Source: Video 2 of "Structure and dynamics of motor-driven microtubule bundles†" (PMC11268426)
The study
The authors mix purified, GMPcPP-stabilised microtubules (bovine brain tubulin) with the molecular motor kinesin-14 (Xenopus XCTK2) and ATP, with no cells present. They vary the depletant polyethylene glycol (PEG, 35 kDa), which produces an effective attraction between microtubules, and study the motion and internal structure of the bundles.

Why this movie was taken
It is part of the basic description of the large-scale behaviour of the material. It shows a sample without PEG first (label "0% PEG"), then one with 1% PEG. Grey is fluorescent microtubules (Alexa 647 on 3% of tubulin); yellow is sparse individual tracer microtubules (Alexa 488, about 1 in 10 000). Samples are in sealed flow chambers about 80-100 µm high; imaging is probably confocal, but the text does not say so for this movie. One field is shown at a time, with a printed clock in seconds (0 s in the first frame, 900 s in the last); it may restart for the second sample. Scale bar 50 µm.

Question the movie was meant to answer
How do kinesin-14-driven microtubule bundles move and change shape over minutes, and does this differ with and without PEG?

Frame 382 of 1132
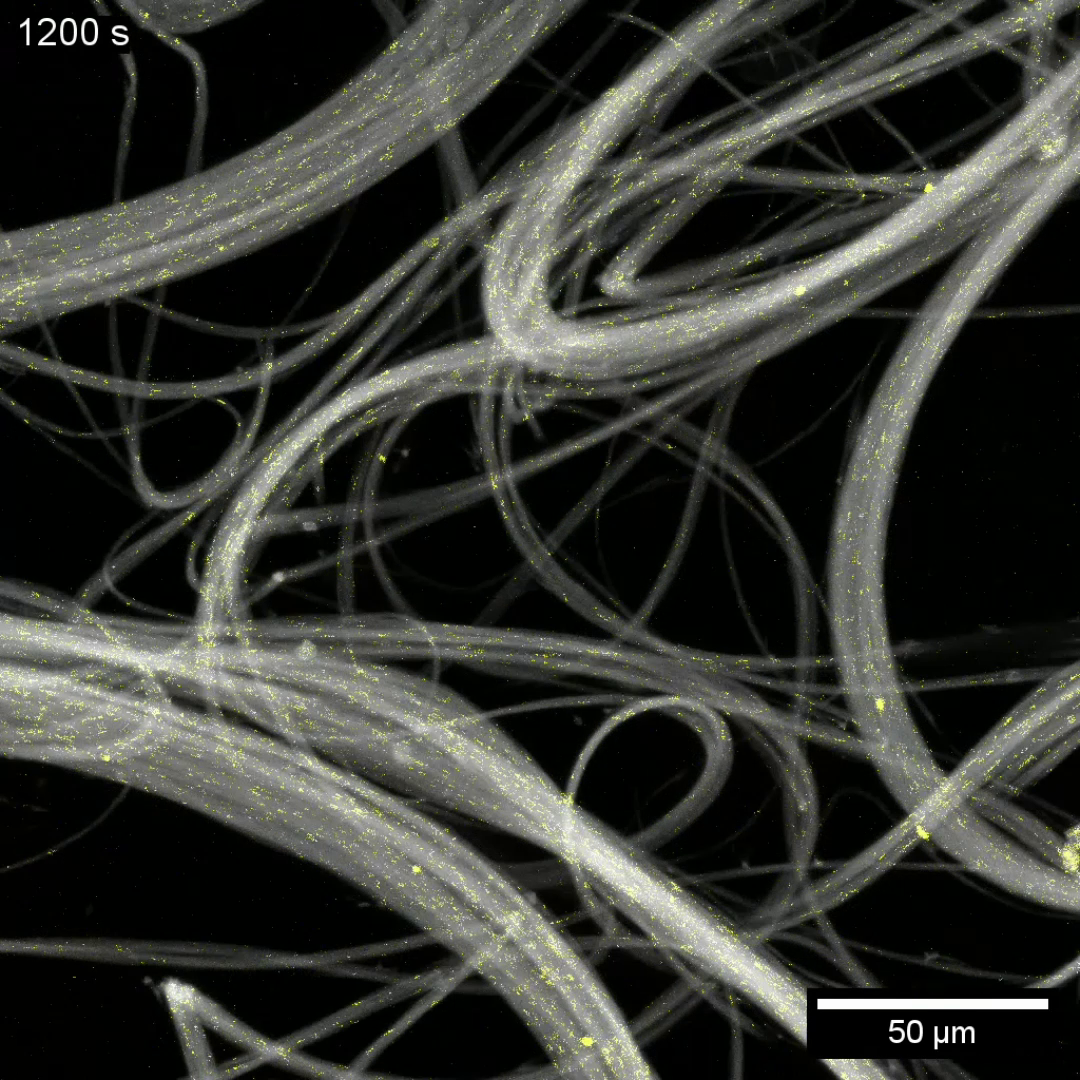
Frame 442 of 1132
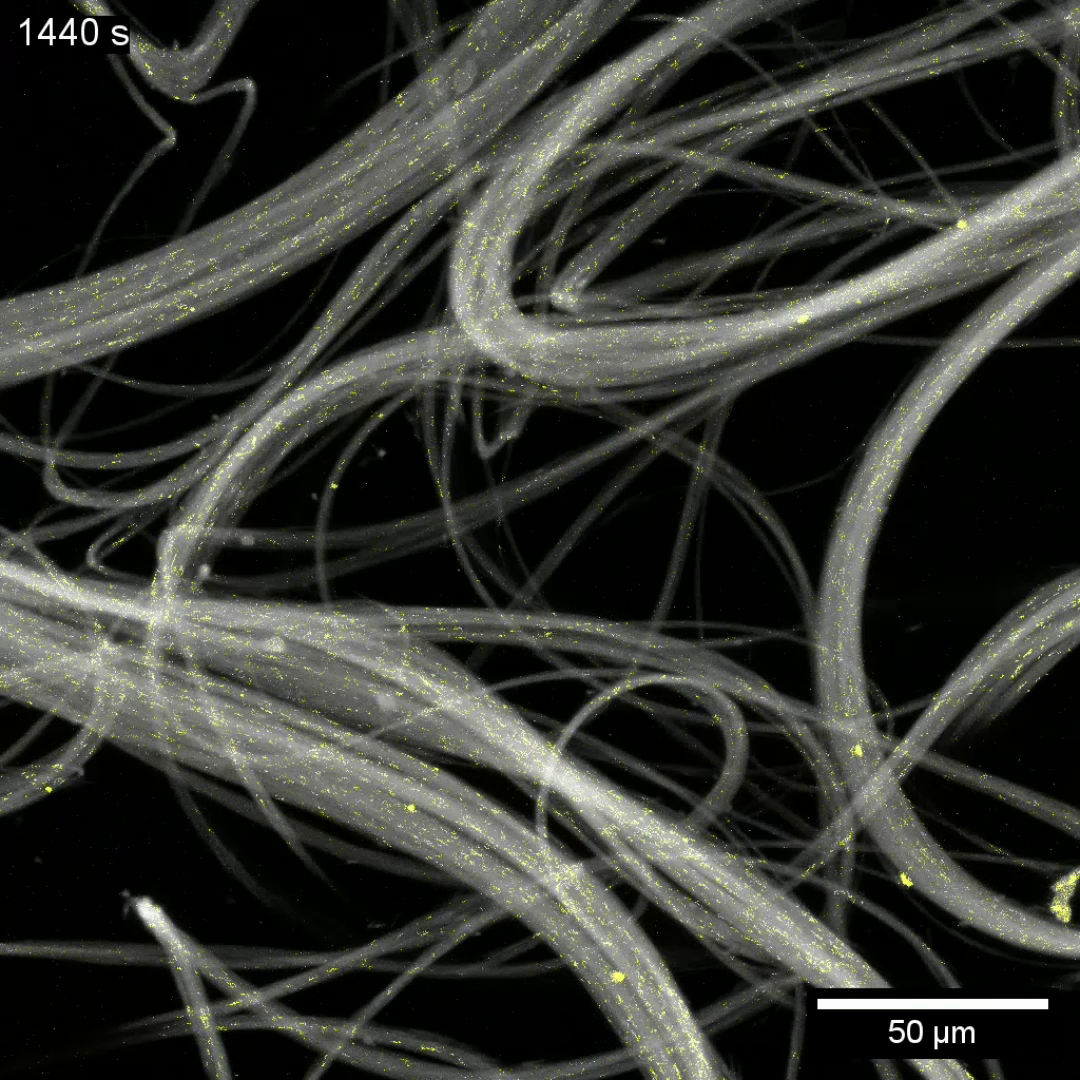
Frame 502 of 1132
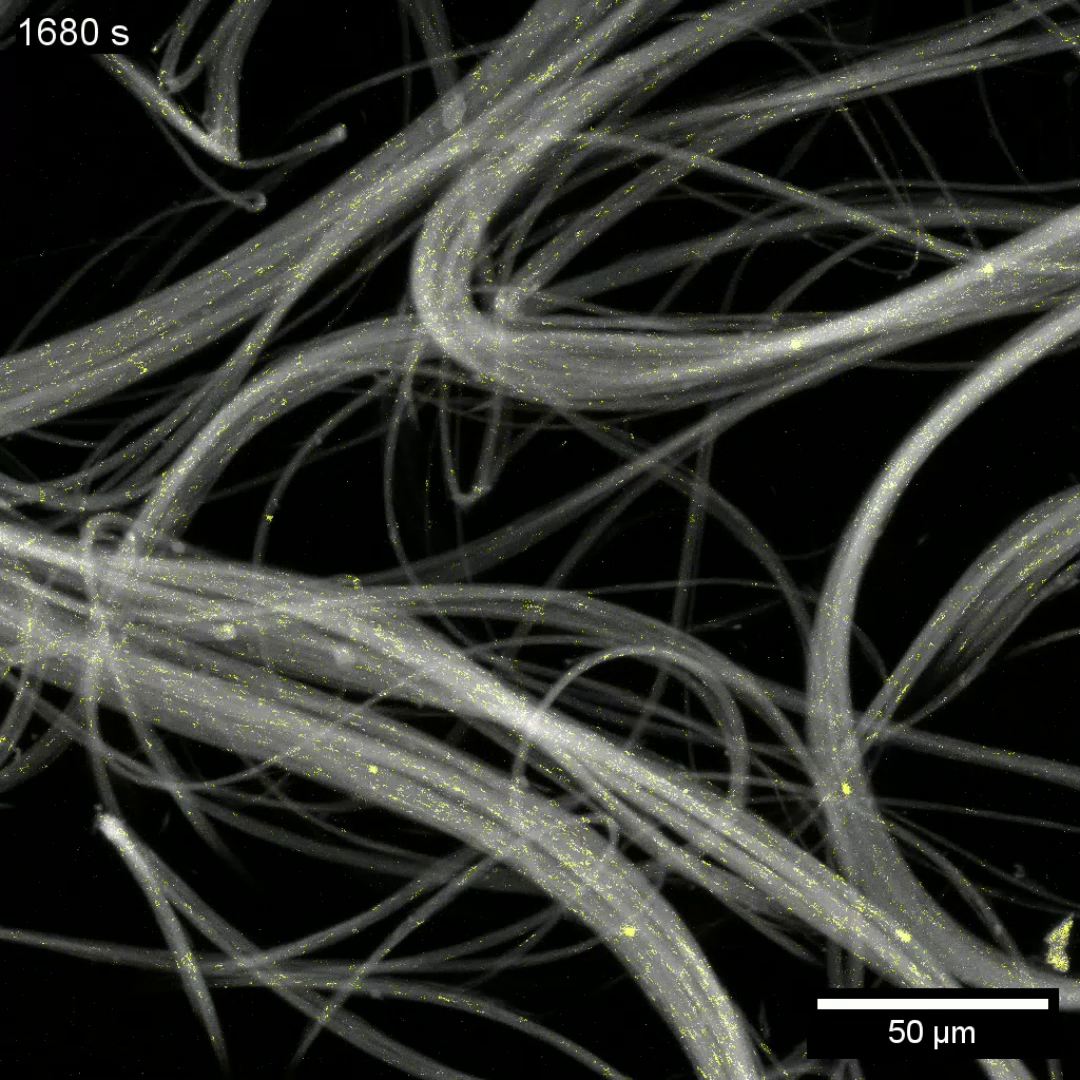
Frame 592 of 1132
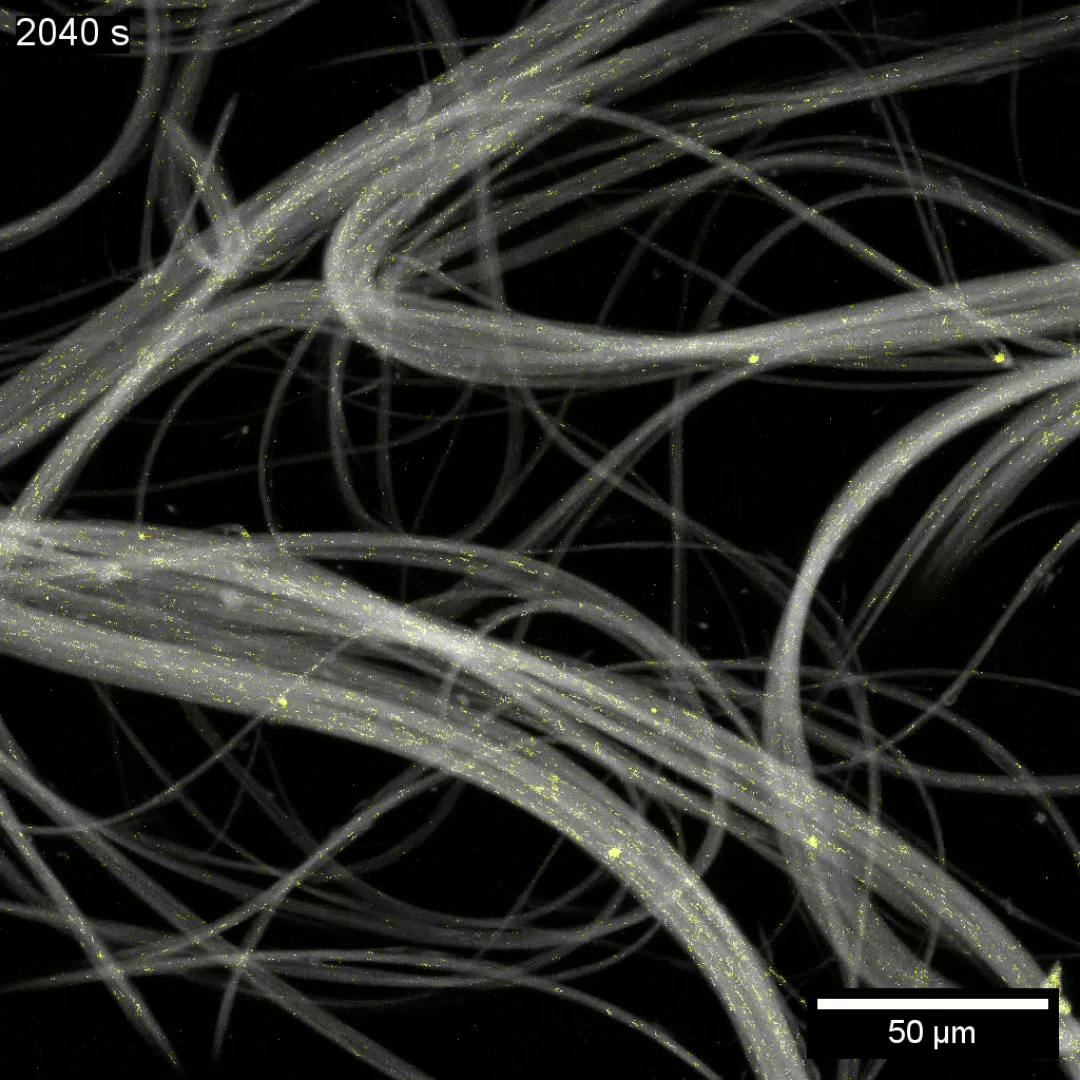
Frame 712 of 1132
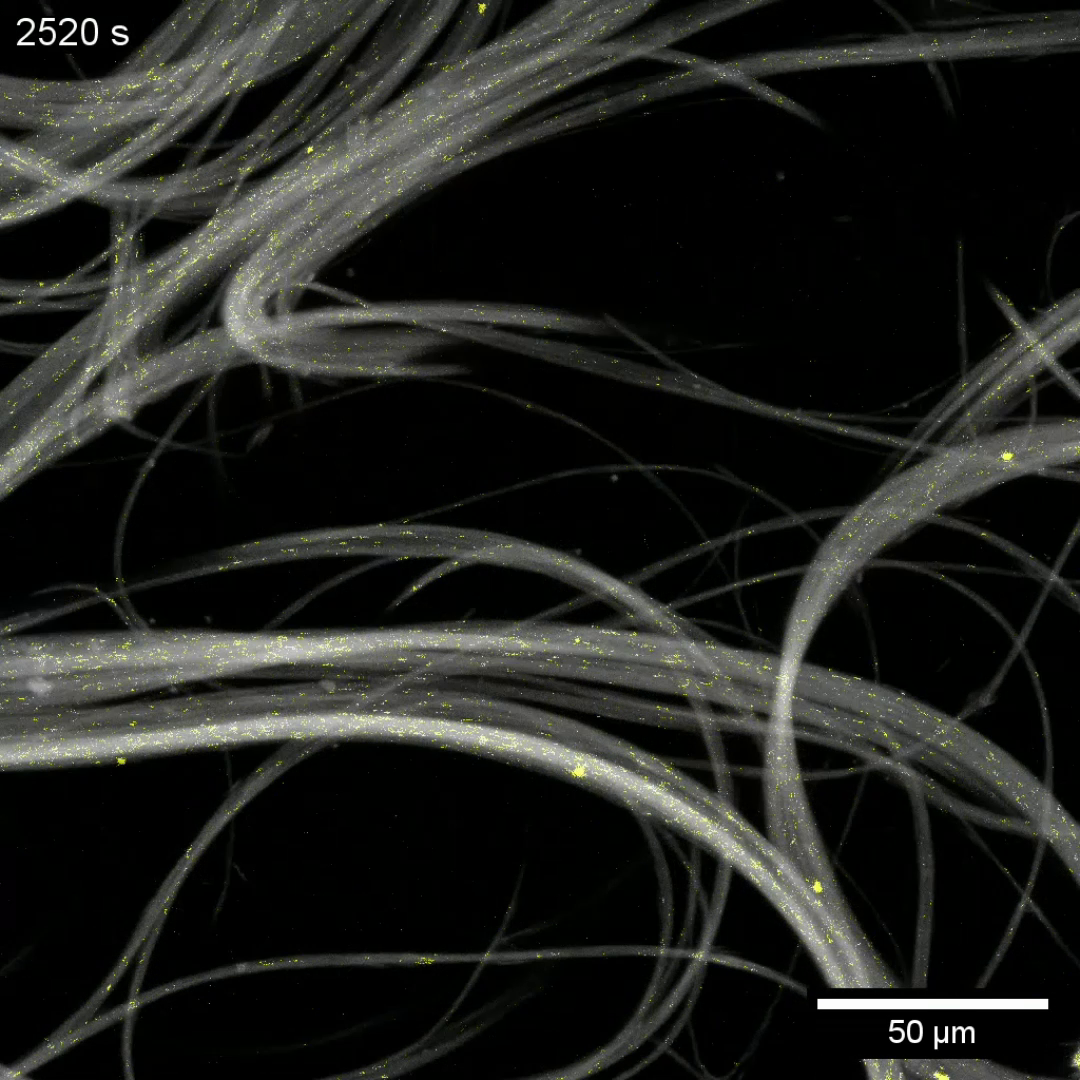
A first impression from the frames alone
The cable stretches at a constant fractional rate, so its two tracer clumps separate faster as they move apart. The clump separation goes from about 52 to 58, 66, 79 and 99 µm between 1200 and 2520 s. The gain per 120 s rises from about 3 to about 5 µm, while the fractional gain stays near 5-6%, close to exponential. Tracers between the clumps also moved by graded amounts from 1440 to about 2160 s. Two strands slipping at one joint at fixed motor speed would give constant gains; extension generated along the whole length would give growing ones. The notes call the rate unchanging but do not draw out this test. Pulling on the cable ends could also give uniform strain, and late in the run one clump sits at the cable edge.

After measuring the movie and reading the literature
A motor-driven cable stretches in proportion to its length
In one microtubule cable driven by kinesin-14 without crowding agent, two marks moved apart faster the farther apart they were, as expected if lengthening is spread along the cable, but where along the cable it happens could not be settled.

First, what did not hold up. If a cable lengthens everywhere, points along it should move by smoothly graded amounts. Pooled tracer matches do, but when whole time intervals are resampled the advantage over a single step is not significant, and interval by interval the graded profile wins in 5 of 11. A tracer cluster inside the cable shows unequal parts: one side grew from 36 to 65 µm, the other from 17 to 19. Of three pairs of clumps in PEG-free cables, one gives a clean constant fractional rate; one paused first; one had a long plateau and cannot decide.

The core observation stands. Kinesin-14 ties microtubules together and slides them, and the bundle lengthens. If lengthening came from fixed-speed slip at one place, two marks would part at constant speed. In the lower cable they do not: separation rises from 52 to 99 µm in 1320 s, gains double, and the fraction stays at 5-7% per 120 s. An exponential leaves 0.28 µm of error and a line 1.25. Bending changes nothing. The fixed-speed term is 0±4 nm/s, against a published sliding speed of 45 nm/s.

Other evidence is supportive but limited. Over the same 720 s, this pair and a shorter pair in another cable gained 42% and 45%; the third gained 26%. Video 4, one bundle per condition, shows a velocity gradient of 0.52e-3 /s at 0% PEG and 0.68e-3 /s at 1% PEG, with wide intervals that exclude zero. The authors' 8.8 nm/s for stripes about 15 µm apart gives about 6e-4 /s (my division).

Seen: proportional separation in one cable. Inferred: extension spread over much of its length, unevenly. Untested: whether the stress comes from motors inside it or from neighbours pulling its ends; cutting would tell. Depth was not recorded, though tilt would need nearly the whole chamber height to explain the change.

The source paper tracks the same kind of marks, 10-50 µm apart, and fits lines (Fig. 1E-F); its stripe curves span only about 14 to 15 µm (Fig. S3). It says exponential extension 'presumably exists' but that its range is too short to tell, and cites telescoping as known for kinesin-1 nematics. The movie thus lends support, from one pair, to a stated presumption in the PEG-free state. Searches found no other kinesin-14 case, but the two closest papers could not be opened.

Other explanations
1. Slip at a single joint at fixed motor speed: fixed speed is contradicted by rising A-B gains and zero intercept. A step in displacement is disfavoured by pooled medians but not excluded statistically. About 5%, since a joint would need to accelerate in proportion to length.

2. Several slip zones, or strain concentrated on the A side: fits the cluster data, where one part grew 36 to 65 µm and the other 17 to 19. This is a non-uniform form of distributed extension; not excluded.

3. Motors speeding up with time: C-D was fast early (8.1 to 6.5% per 120 s at 120-480 s) and A-B's fraction is flat, against; but E-F went from no growth to 5-10%, so local speed-up happens. About 8%.

4. Ends pulled by neighbouring bundles: same kinematics, not excluded; no force or cutting data. Weakened by buckling and extension in all bundles the paper plots. About 20%.

5. Tilt into the image plane: no depth data. Explaining 52 to 99 µm wholly would need about 58 degrees and 84 µm, nearly the whole chamber (my geometry). Under 5% as sole cause; could bias the rate.

6. Clumps on opposite-polarity filaments: would add a fixed speed, bounded at about 8 nm/s for A-B. The inner cluster's drift of about 8 nm/s could be such sliding.

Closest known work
Nearest opened: PMC11268426 (the source). Same system, same kind of mark and the extension itself; linear fits, exponential presumed but called hard to distinguish. What is left as new: one PEG-free pair followed over 52-99 µm where exponential clearly beats linear and a fixed-speed term is bounded.

Its ref. 23, kinesin-1 active nematics (not found by search 32, not opened; as described): pair velocity rises linearly with separation. Same kinematics; other motor, 2D, with depletant. Its ref. 19 (not found by search 33, not opened; as described): kinesin-14 without depletant, antiparallel populations part at constant speed independent of separation.

PMC9835929 (opened, passages): kinesin-4 phases; exponential contraction, no bundle elongation in passages seen. PMC10933839 (opened, passages): filament-pair strain rate in a myosin active-nematic model, no bundle elongation curve in passages seen. PMC4639704 (abstract only): simulated expansion of 1D motor-driven microtubule bundles.

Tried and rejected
First patch tracking in raw coordinates was noisy with many false matches; replaced by matching in a straightened, co-stretching frame with a mirrored null.

Single-step v linear profile, resampled by interval: not significant (-0.05 to 0.40 µm), linear better in 5 of 11. My earlier statement that the linear profile simply beats a step is therefore withdrawn.

E-F from 600 s fits well (0.43 v 0.65 µm) but the start was chosen after seeing the pause, so it is not counted as a clean repeat.

1% PEG half: a junction clump and a lower clump part by 7.5, 6.8, 7.2, 8.1% per 100 s (116 to 155 µm), but one starts at a cable edge and the other lies at a crossing and fades; not counted.

Cable width was not used because strands merge and the clumps approach the edge. Video 3 was not remeasured.

